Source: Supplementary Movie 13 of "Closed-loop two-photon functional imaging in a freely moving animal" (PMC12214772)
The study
The authors build a two-photon microscope that tracks one neuron in a Drosophila larva and images the surrounding nervous system while the animal is unrestrained. The larva lies on an agarose-coated coverslip under the objective. An infrared camera below films behaviour.

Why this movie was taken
The caption gives only the number. From its place among the movies and the look of the frames, it probably shows the immobilization stage, but this is not certain. In that device, piezo actuators raise or lower a clear acrylic piece beneath the larva, and so set how strongly it is compressed against the coverslip; the camera looks up through the acrylic. The frames are a single greyscale panel, apparently infrared, in which brightness is reflected or scattered light and not neural activity. No labels, clock or scale bar are visible. Genotype, larval stage, frame interval and scale are not given for this movie.

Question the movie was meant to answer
How do the larva's appearance, shape and movement vary over the recording, and does anything suggest a change in contact with the acrylic?

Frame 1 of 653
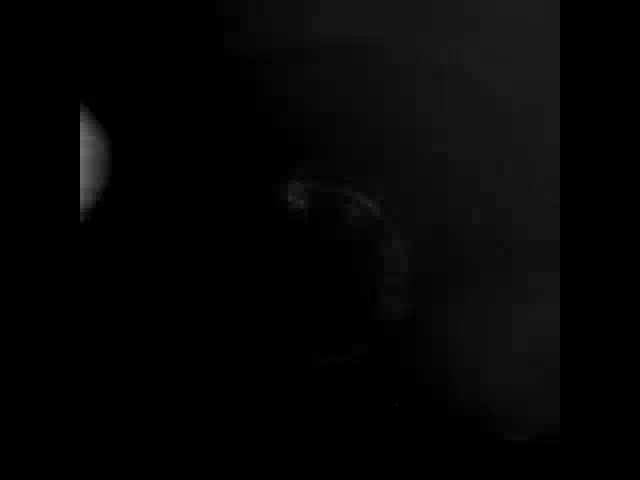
A Drosophila larva is a soft, fluid-filled tube. Segmental muscles squeeze the hemolymph and gut inside an elastic cuticle, and this hydrostatic pressure transmits force and holds the body's shape. In larvae generally, motor circuits in the ventral nerve cord drive crawling by passing contraction from segment to segment, while asymmetric contraction of the anterior segments bends the body. Ventral denticle belts provide grip, so crawling depends on how the animal meets its substrate. If this is the immobilization stage, acrylic pressing on the cuticle should flatten and widen the body, raise its internal pressure and restrict the lifting and sliding of segments. Touch and stretch receptors in the body wall would sense that load, and the larva might respond by struggling or bending.

Here the larva is probably not yet in view, except perhaps for a strongly scattering, rounded edge at the border of the field. Air-filled tracheae, fat body and cuticle all scatter infrared light, so a body flank would look like this. A faint curved arc nearer the centre is too dim, and lacks the texture, to be a body; it is more likely a reflection or residue in the device. Neither contact, compression nor movement can be judged yet.

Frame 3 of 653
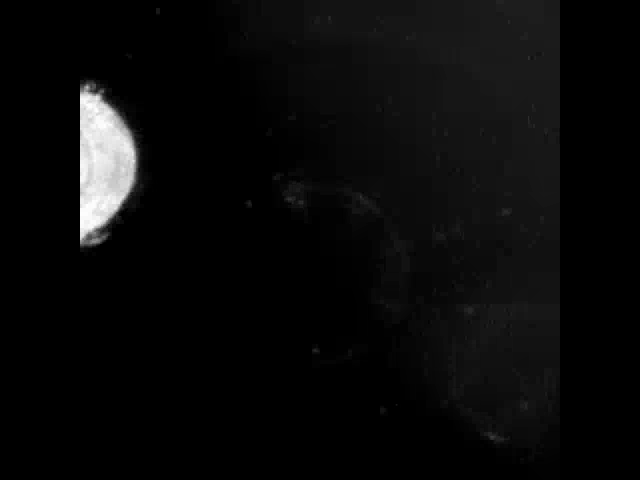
The larva is probably starting to come into the field. The bright edge at the border has become a broad, textured dome with a sharp, rounded contour and small bright bumps along its margin, as expected of cuticle and fat body on the outside of a bent trunk. Scattering this strong and this grainy is unlike the smooth haze of the empty device.

Too little of the body shows to tell head from tail, or crawling from carriage by the stage, and the frame interval is unknown. The faint arc near the centre keeps its place and shape while the dome advances, so it is not responding like an animal and is probably a reflection or residue. With no complete outline there is no width or length to compare, so these frames say nothing yet about load from the acrylic.

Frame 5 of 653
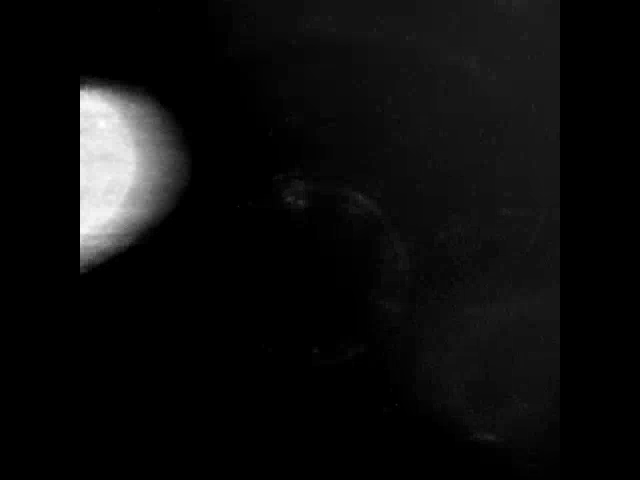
The larva is probably being carried further into the field. The bright dome, most likely the outer side of its bent trunk, extends much deeper into view, and its leading edge is smeared into a smooth, graded rim, as expected if it moved quickly while the frame was exposed.

Movement this fast and this uniform looks more like the stage, or handling, than crawling: no segmental wave, lengthening or narrowing shows along the visible flank. The larva may still be working its muscles, but blur would hide it. The faint arc near the centre does not move with the body, which again marks it as part of the device.

No spiracles, tracheae or mouth hooks show which part of the animal this is, and neither compression nor its release can be inferred.

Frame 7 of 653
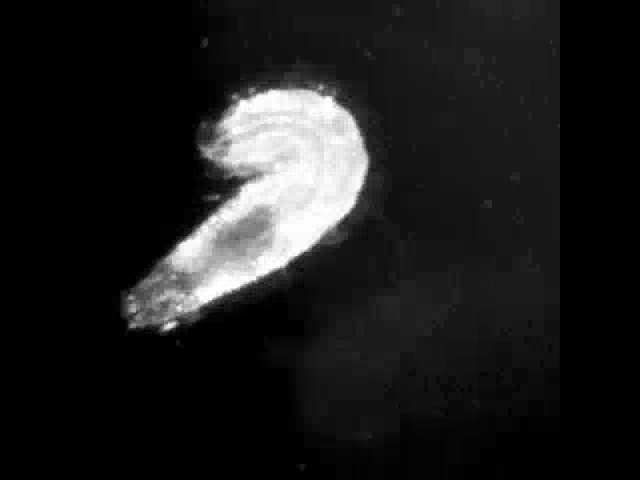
The larva is now unmistakable: a complete body bent into a tight hook, one end folded back beside the straighter half. The dome seen before was the outside of this bend entering the field.

Larvae bend this way by contracting longitudinal muscles more strongly on one side, while internal fluid pressure keeps the other side taut. The smooth outer curve and crowded inner flank fit that, but a load could also hold the bend in place. Fat body probably makes the trunk scatter so strongly, leaving both ends darker; the dark oval may be gut or a gap in the fat. Head and tail remain unclear.

Such a large displacement over two frames suggests stage motion, handling or a cut as readily as crawling. The sharp outline may mean less motion or better focus, and without an earlier full outline, widening under the acrylic cannot be judged.

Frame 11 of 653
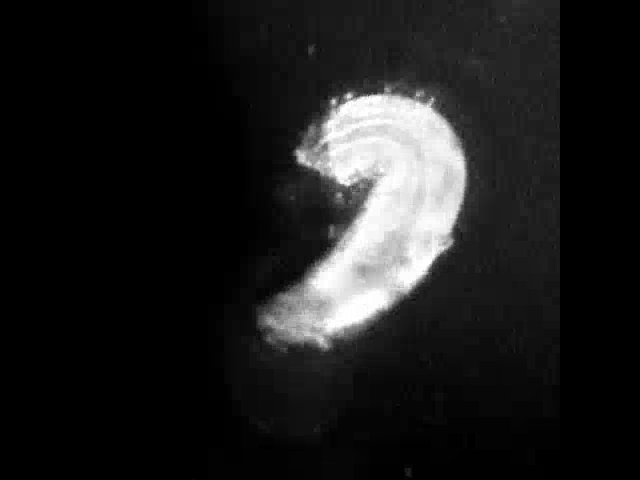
The larva is partly unbending: the tight hook opens into a wider C, and the longer, straighter half swings away from the folded end and takes on a gentle curve. Relaxing longitudinal muscles on the inner flank, or contracting those on the outer one, would do this, with internal fluid pressure and cuticle elasticity helping the body spring back. Passive recoil is also possible.

Most of the animal's travel is not crawling. Specks on the surroundings shift almost as far, so the stage probably moved. Relative to them, the longer half's tip draws toward the bend while the folded end moves little, but no segmental wave is resolved.

The dark oval travels with that half, becoming fainter and more broken, as expected if gut or fat shifts or the body rolls; changed lighting could contribute. The trunk does not clearly widen or narrow, so unbending does not show whether the acrylic load changed.

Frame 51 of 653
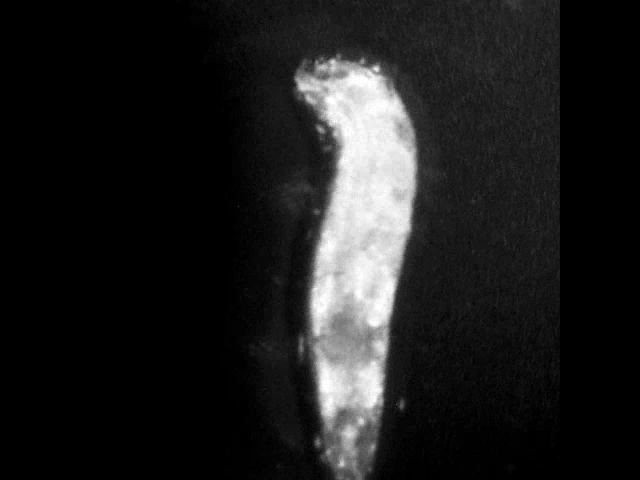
The larva is straightening and stretching out, with one end acting as an anchor. The folded end stays almost in place relative to surface specks until about frame 31, while the tapered half swings into line and pushes away, its tip finally leaving the field. Longitudinal muscles on the inner flank are probably relaxing, while pressurized hemolymph extends the segments. The slightly slimmer trunk fits elongation at nearly constant volume.

The tapered, leading end is probably the head and the folded end the tail, where paired pale lines look like tracheal trunks. The dark oval travels with the head half, so it is probably a gap in the fat body over gut or nervous system.

From about frame 38 the specks shift while the oval stays nearly fixed in view, so the stage may be following the larva's advance. A tail hook remains, and no complete peristaltic wave is resolved. Free extension without widening argues against tight clamping here, but lighter contact cannot be excluded.

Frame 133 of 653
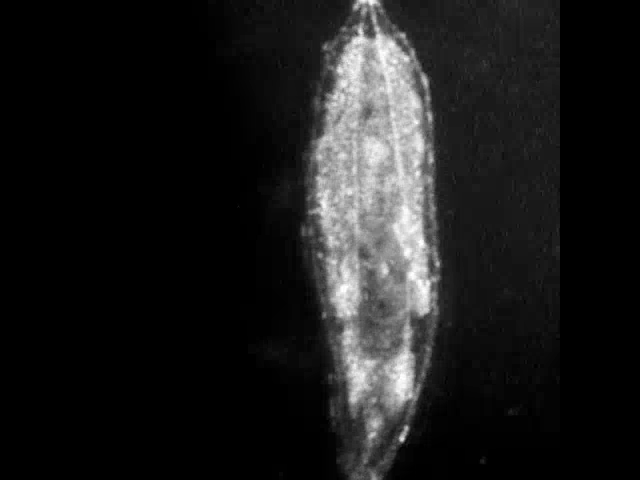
The larva crawls until it is probably flattened between acrylic and coverslip. As its tail hook opens, two contraction waves run from rear to front, at about 55 to 59 and 69 to 75, each a bright, shortened zone travelling forward; the head and front fat-body lobes draw back as it arrives, then surge out. The waves are about 16 frames apart. Forward crawling in other larvae uses such tail-to-head waves (PMC9199175). From 83 to 87 the tail pulls forward, probably starting a third stride.

Squeezing seems to cut that stride off. Between frames 87 and 95 the trunk broadens by nearly a third, while the tail is pushed back out and the body grows slightly longer. A body of nearly constant volume can widen and lengthen only by thinning, here by roughly a fifth; a muscular squeeze would trade width for length. In a larva chip, pressing an animal about 200 micrometres thick into a 140 micrometre chamber stopped its movement (PMC3264548).

The anatomy agrees. A translucent rim of body wall separates from the fat body, as if hemolymph and organs spread sideways, and two tracheal trunks converge on paired posterior spiracles, confirming the tail. From frame 106 only slight stretching remains, with no wave or struggling, so restraint is likely though a pause cannot be excluded.

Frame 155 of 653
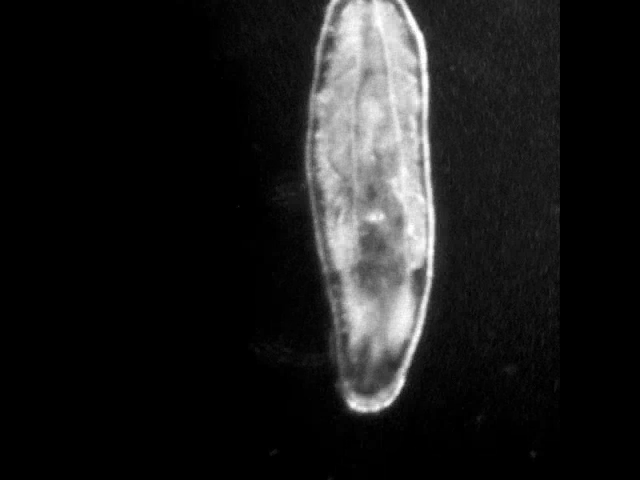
The larva draws in its head, probably because the acrylic is beginning to back off and the contact is peeling from the head end. The stage shifts first, carrying larva and surface specks together and bringing the head tip into view. From frame 147 the specks hold still, but the tapered front end retreats by about a sixth of the trunk's width and becomes blunt, with the front fat-body lobes moving back less. Elastic recoil of the cuticle, retractor muscles, or both could do this.

A bright reflecting band appears at the head tip at frame 149, thickens, and outlines the visible body by 155. It is probably the edge of the wet contact between cuticle and acrylic, which stands out once the body margin starts to curve away. The granular surface turns smooth and transverse tracheal branches show more clearly, so the central contact may still be wet and close.

The trunk keeps the full width of the flattened state, so most of the load probably remains, and closer wetting without release cannot be excluded.

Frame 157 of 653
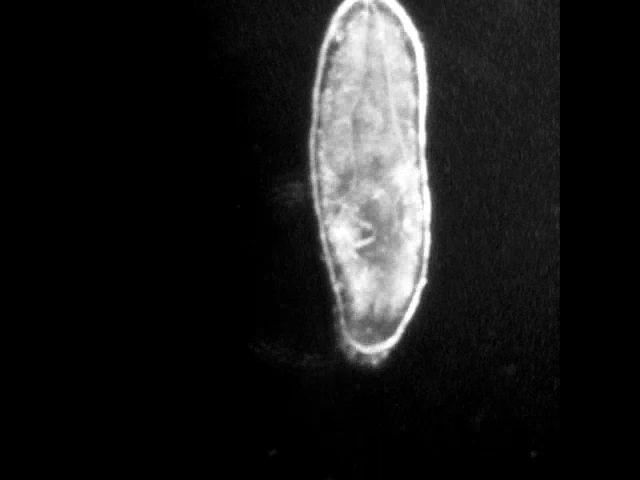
The larva abruptly shortens from both ends as part of the squeeze is probably taken off. The head retreats by nearly half the trunk's width while the tail is drawn slightly into view, and the trunk narrows by about a twentieth instead of widening. Surface specks stay put, so this is a change of the body itself. Nearly all of it falls within one frame step; missing frames could exaggerate the speed.

A body of nearly constant volume that covers 10 to 15 per cent less area must thicken by about that much. Longitudinal muscle contraction, as in a startle, would shorten the animal but should also broaden it unless room opens in depth, so a yielding or retreating acrylic is needed as well. Muscles and elastic recoil may both contribute.

The front fat-body lobes move back and close the dark gaps, while bright, kinked lines, probably tracheae buckling as the body shortens, appear between them. A blurred fringe of head now lies beyond the bright band, so the band there is no longer the body's outline but the contact edge, with the head tip lifted away from the acrylic.

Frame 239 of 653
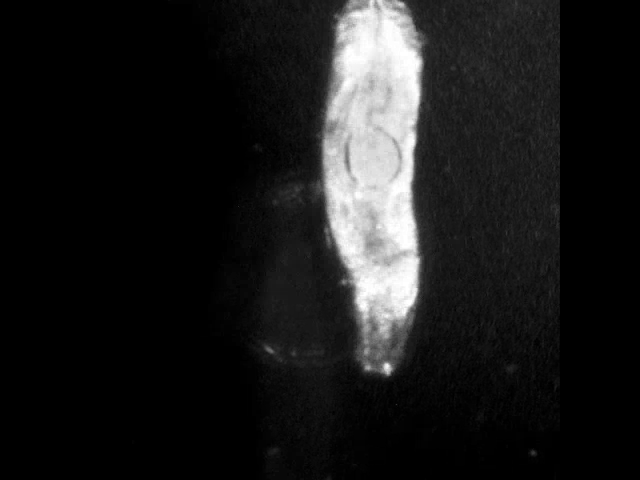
The larva is probably being decompressed in steps, then regaining its own shape and movement. By frame 185 its trunk is narrower by about a quarter while the head and tail draw inward. At nearly constant volume, a body that loses both width and length must thicken, so muscular squeezing alone does not explain this. Meanwhile the bright band pulls away from the body margin, becomes an oval by 189 and a small ring on the mid-trunk by 197 to 201, as a retreating contact patch or liquid bridge would. Ever more of head and tail lies outside it. The cuticle becomes granular and hides the organs, consistent with lost wet contact.

From about frame 187 the head slowly re-extends, by roughly three-quarters of a body width by 239; the front trunk slims and bends, and cuticular folds appear, probably through renewed segmental muscle action. No complete peristaltic wave is resolved. At frame 203 the ring breaks up, and by 205 it is thin and dark and no longer shrinks. It stays put as the body moves, so it is probably residual liquid on the acrylic rather than an organ.

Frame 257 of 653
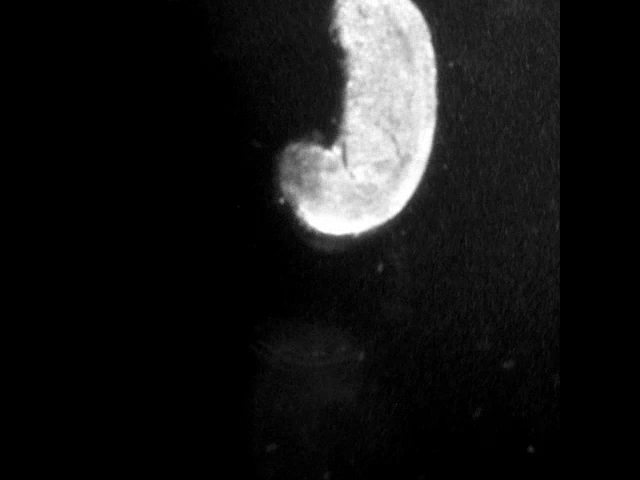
The larva pulls in its head and then bends it sharply to one side, so its muscles can now deform the body freely. From frame 242 to 245 the head end retracts by about half a trunk width and straightens, consistent with longitudinal muscles shortening on both sides. Contraction then probably becomes one-sided: from frame 248 the front segments swing round, and by frame 257 they form a hook whose tip points partly back toward the tail. The inner flank creases while pressurized hemolymph keeps the outer wall smooth and taut.

Surface specks barely move, so this is behaviour rather than stage motion. The ring also stays with the specks as the body slides past, supporting my reading of it as a mark on the device. A bend this large argues against firm clamping.

It could be an exploratory head sweep or a turn. In other larvae strong C-bends precede escape rolling, but no roll is resolved here.

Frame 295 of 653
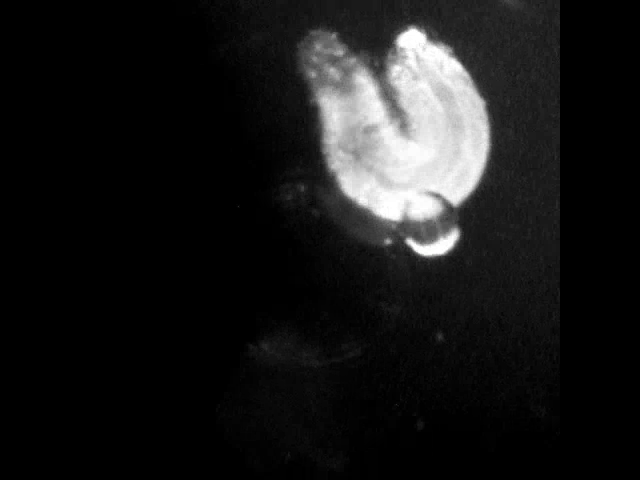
The larva turns the sharp bend into a near-complete U-turn, with the head leading back alongside its own tail. Until about frame 276 the surface specks hold still while the head extends past the inner flank; by frame 295 it has advanced about two body widths relative to them. The inner longitudinal muscles probably keep the bend while internal pressure and segmental contractions push the front segments forward, though no full peristaltic wave is resolved. This favours a reorienting turn over escape rolling.

From about frame 278, and most strongly after 286, the specks also shift, so stage motion probably brings the tail, with its bright spiracle region, into view. The bend itself draws back by more than half a body width relative to the specks.

That withdrawal uncovers the ring, which stays with the specks and acts like a small lens with a bright crescent, strengthening the case for a droplet left on the device. The trunk does not widen. Its smoother surface and clearer pale lengthwise lines from frame 282 could mean renewed wet contact, but blur or focus could explain them too.

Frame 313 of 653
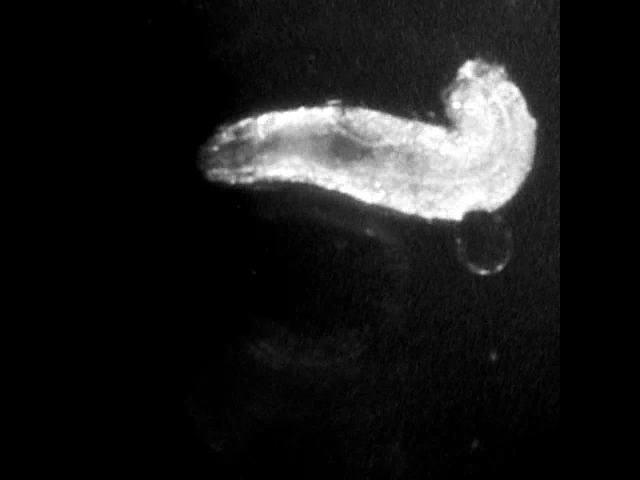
The larva opens the U-turn and settles its front half at roughly a right angle to its old axis, probably by relaxing the longitudinal muscles on its inner flank and tightening those on the outer one while internal pressure stiffens the front segments. Relative to the surface specks, the tail barely moves and acts as an anchor, while the head swings about two trunk widths away. It goes in steps: a first swing by frame 298, extension to frame 304, a blunt-headed pause at 307, then a second swing by 310 and a tapering stretch by 313. In other larvae a reorientation begins with such a head sweep, driven by asymmetric contraction of the front segments, before crawling resumes (PMC3156121), so the wide U-bend was probably an exploratory sweep within a turn. The tail hook persists and no peristaltic wave is resolved.

Such free bending without widening argues against firm clamping. Between frames 301 and 304 the presumed droplet abruptly loses its bright crescent and becomes a dark disc, and by 313 the cuticle looks granular again. A changed gap or lost wet contact could explain both, but the stage also shifted, so altered lighting or focus remains possible.

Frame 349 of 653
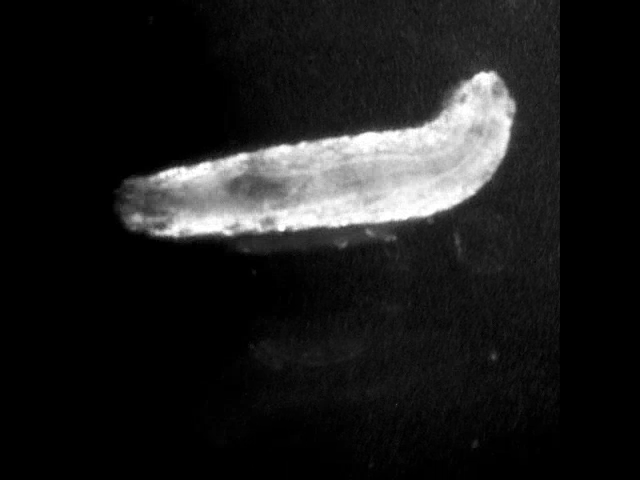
The larva crawls forward on its new heading and straightens, bringing its rear into line. Surface specks hold still while its head gains nearly one trunk width and the dark oval moves forward with it, so the front body is advancing, not just the head stretching. The rear bend steps forward mainly between frames 319 and 325, and the tail hook opens after 331, so the tail no longer acts as a fixed anchor. In other larvae, peristaltic waves after a head sweep push the posterior segments into alignment with the head (PMC3156121).

Progress comes in two strokes. The tail end shortens first, at 321 to 325 and again at 337 to 339; then the head draws back by about a quarter of a trunk width, to 329 and to about 344, and surges forward, by 337 and by 349. The strokes are about 15 frames apart, close to the stride interval before the first squeeze, so this is probably forward peristalsis and the setbacks are part of each stride. The travelling contraction itself is not clear along the curved trunk.

The trunk does not clearly widen, and this sliding argues against firm clamping. The presumed droplet's rim fades in place as the body pulls away, perhaps because it loses light scattered from the larva or its liquid spreads, so it is weak evidence about acrylic contact.

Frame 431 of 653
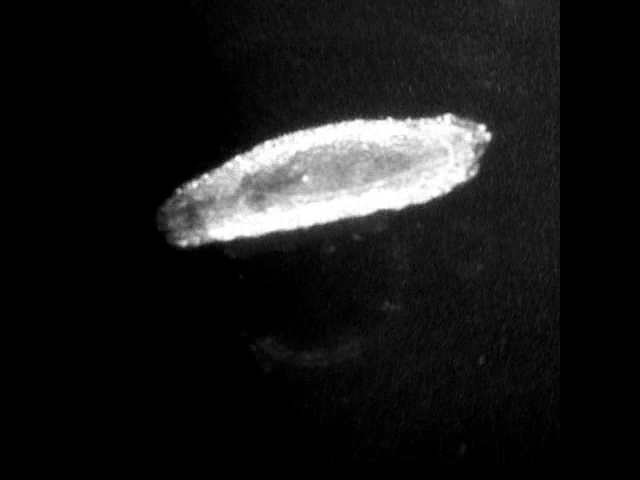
The larva is probably squeezed fully twice and partly a third time. Crawling stops as its outline widens at 357, followed by a larger step at 363. At 363 and 390 it is a quarter to a third wider, and about a third longer, than when released at 376. At nearly constant volume that requires thinning, so muscle alone does not explain it, and surface specks that hold still from 363 to 376 argue against a magnification change. Hemolymph and organs apparently spread sideways, revealing both tracheal trunks to the spiracles and the dark gap between pale front lobes. This repetition strengthens the flattening interpretation.

By 376 and again by 404 the larva is short and blunt-headed, much shorter than when crawling at 349 though about as wide, so it is probably thicker than then. Elastic recoil could restore depth while longitudinal muscles stay contracted, perhaps defensively. At 403 a small bright oval lies on the mid-trunk, as after the first release: probably the contact patch shrinking.

From about 409 to 415 the body broadens again by nearly a quarter, but lengthens less. It relaxes at 417, where bright lines cross both front body and tail, probably contact edges; by 431 they have faded and the cuticle is granular, suggesting wet contact was partly lost. No crawling resumes.

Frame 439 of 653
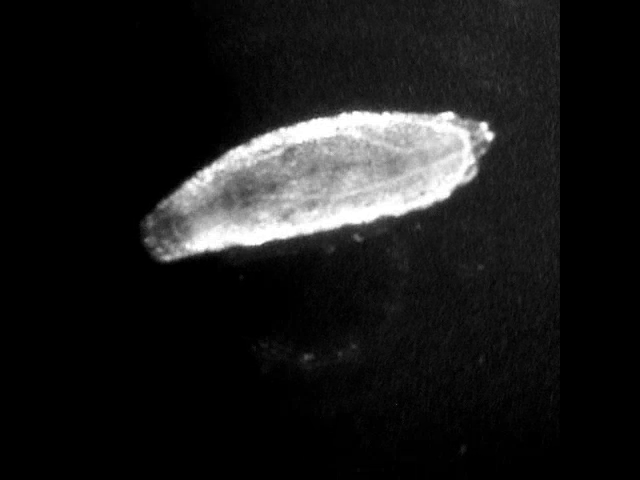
The larva is probably being squeezed again, with contact spreading just before the body flattens. By frame 435 its granular cuticle looks smoother and the dim central zone has a sharper edge, as expected if wet contact re-forms, while its outline barely changes. Within the next frame step the trunk widens by roughly a seventh and the head moves forward slightly, with the tail tip nearly fixed; the new shape then holds to frame 439. Growth in both width and length again implies thinning, and the stationary surface specks argue against magnification.

Hemolymph and organs probably spread sideways: the dim centre broadens between the bright flanks, and paired tracheal trunks become visible toward the spiracles. A bright line now lies nearer the tail tip and is sharper, probably the contact edge expanding, with the spiracles outside it. No bending or peristalsis follows, so restraint is plausible, though the interval is too short to exclude a pause.

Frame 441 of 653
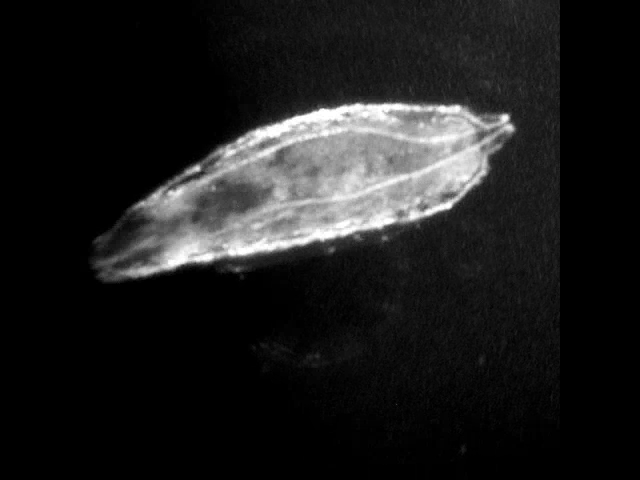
The larva is probably being squeezed harder, in a second and larger step than the one at about frame 436. Its trunk widens by about a tenth while the body lengthens by about a fifth, with the head and tail pushed outward in opposite directions; the area it covers grows by about a quarter, so at nearly constant volume it must thin by about a fifth. Relaxing longitudinal muscles could lengthen it but should slim it, and still surface specks argue against magnification. Most of the change occurs within one frame step, too fast here to resolve a crawling wave.

Displaced hemolymph probably drives the narrow ends outward: the head tip moves much farther than the dark oval, and the spiracles are drawn out beyond a pinched tail. Both tracheal trunks now run as sharp, smooth lines far forward, and the thick bright flanks thin to a rim, as expected if the body wall is pressed flat and organs spread sideways. The contact edge inside the tail merges with the body margin, suggesting nearly full contact. This makes a mere pause unlikely.

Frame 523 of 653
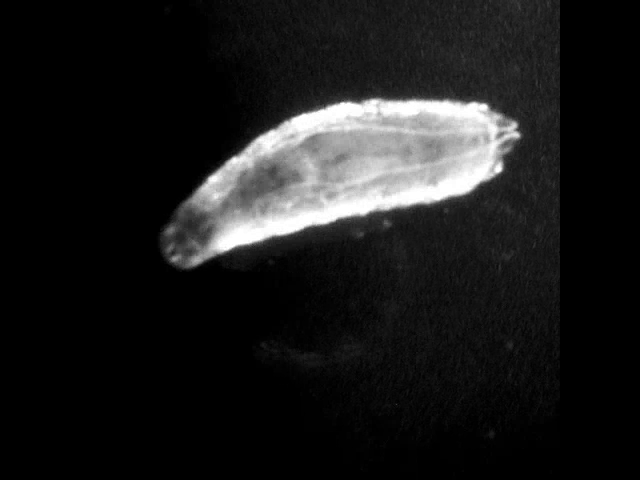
The larva is probably squeezed and released about five times here, and a sixth squeeze is under way by frame 523. It is long, broad and flat at frames 441 to 455, 471 to 489, 495, 501 to 503 and 509 to 513. Between these it is shorter and narrower, at about 461, 493, 499, 505 and 517. At 461 and 517 its length has fallen by roughly a fifth and its width by a fifth to a quarter, so at nearly constant volume the body must thicken by a third or more; longitudinal muscle contraction alone would not explain it. Both ends draw inward together in these releases, so this is not crawling.

The cycles grow shorter: the first flat phases last some 15 frames, the later ones only a few, and several of these changes fill a single frame step. That pace and repetition suit an actuator better than a behaviour. Each release probably lets cuticle elasticity restore depth while the animal stays short and blunt, and no stride fits between squeezes. The tracheae blur at each release and sharpen at each squeeze; at 467 and 523, part-way into squeezes, a contact edge lies inside the tail.

Granular cuticle at 481, when the larva is flat, makes texture a poor guide to wet contact. Between about 475 and 487 the specks and larva shift together, so the stage moved.

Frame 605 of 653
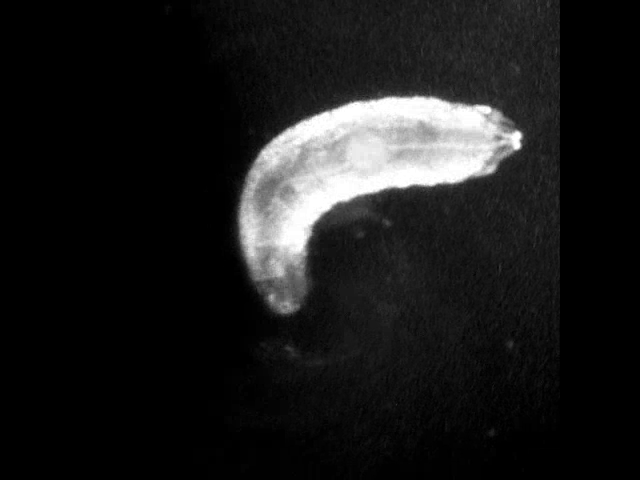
The larva is probably squeezed once more, then freed from most of the load, and only then bends. It is broad and flat by frames 529 to 533. By 541 its trunk is narrower by more than a quarter and the body shorter by about a quarter, so it must thicken at nearly constant volume. The tracheal trunks bow and blur, and the two spiracle branches draw together at the tail, as expected when a flattened body recovers its depth. A small bright ring appears on the mid-trunk at 543, as in the earlier release, probably the contact patch shrinking. The trunk then regains about a tenth of its width, perhaps as an adhering liquid bridge stops stretching it in depth.

After frame 564 the front segments swing round, mostly by 591, and the bend is held to 605. Longitudinal muscles on the inner flank probably shorten while internal pressure keeps the outer wall taut. The tail and surface specks barely move, so this is a head sweep or the start of a turn, not crawling or stage motion.

A pale disc on the mid-trunk, clear at 578 and 605, stays put as the front bends, perhaps a last small contact patch or liquid bridge, so light contact may remain. At 605 the cuticle looks smoother without any widening, so focus or wetting could be changing without renewed compression.

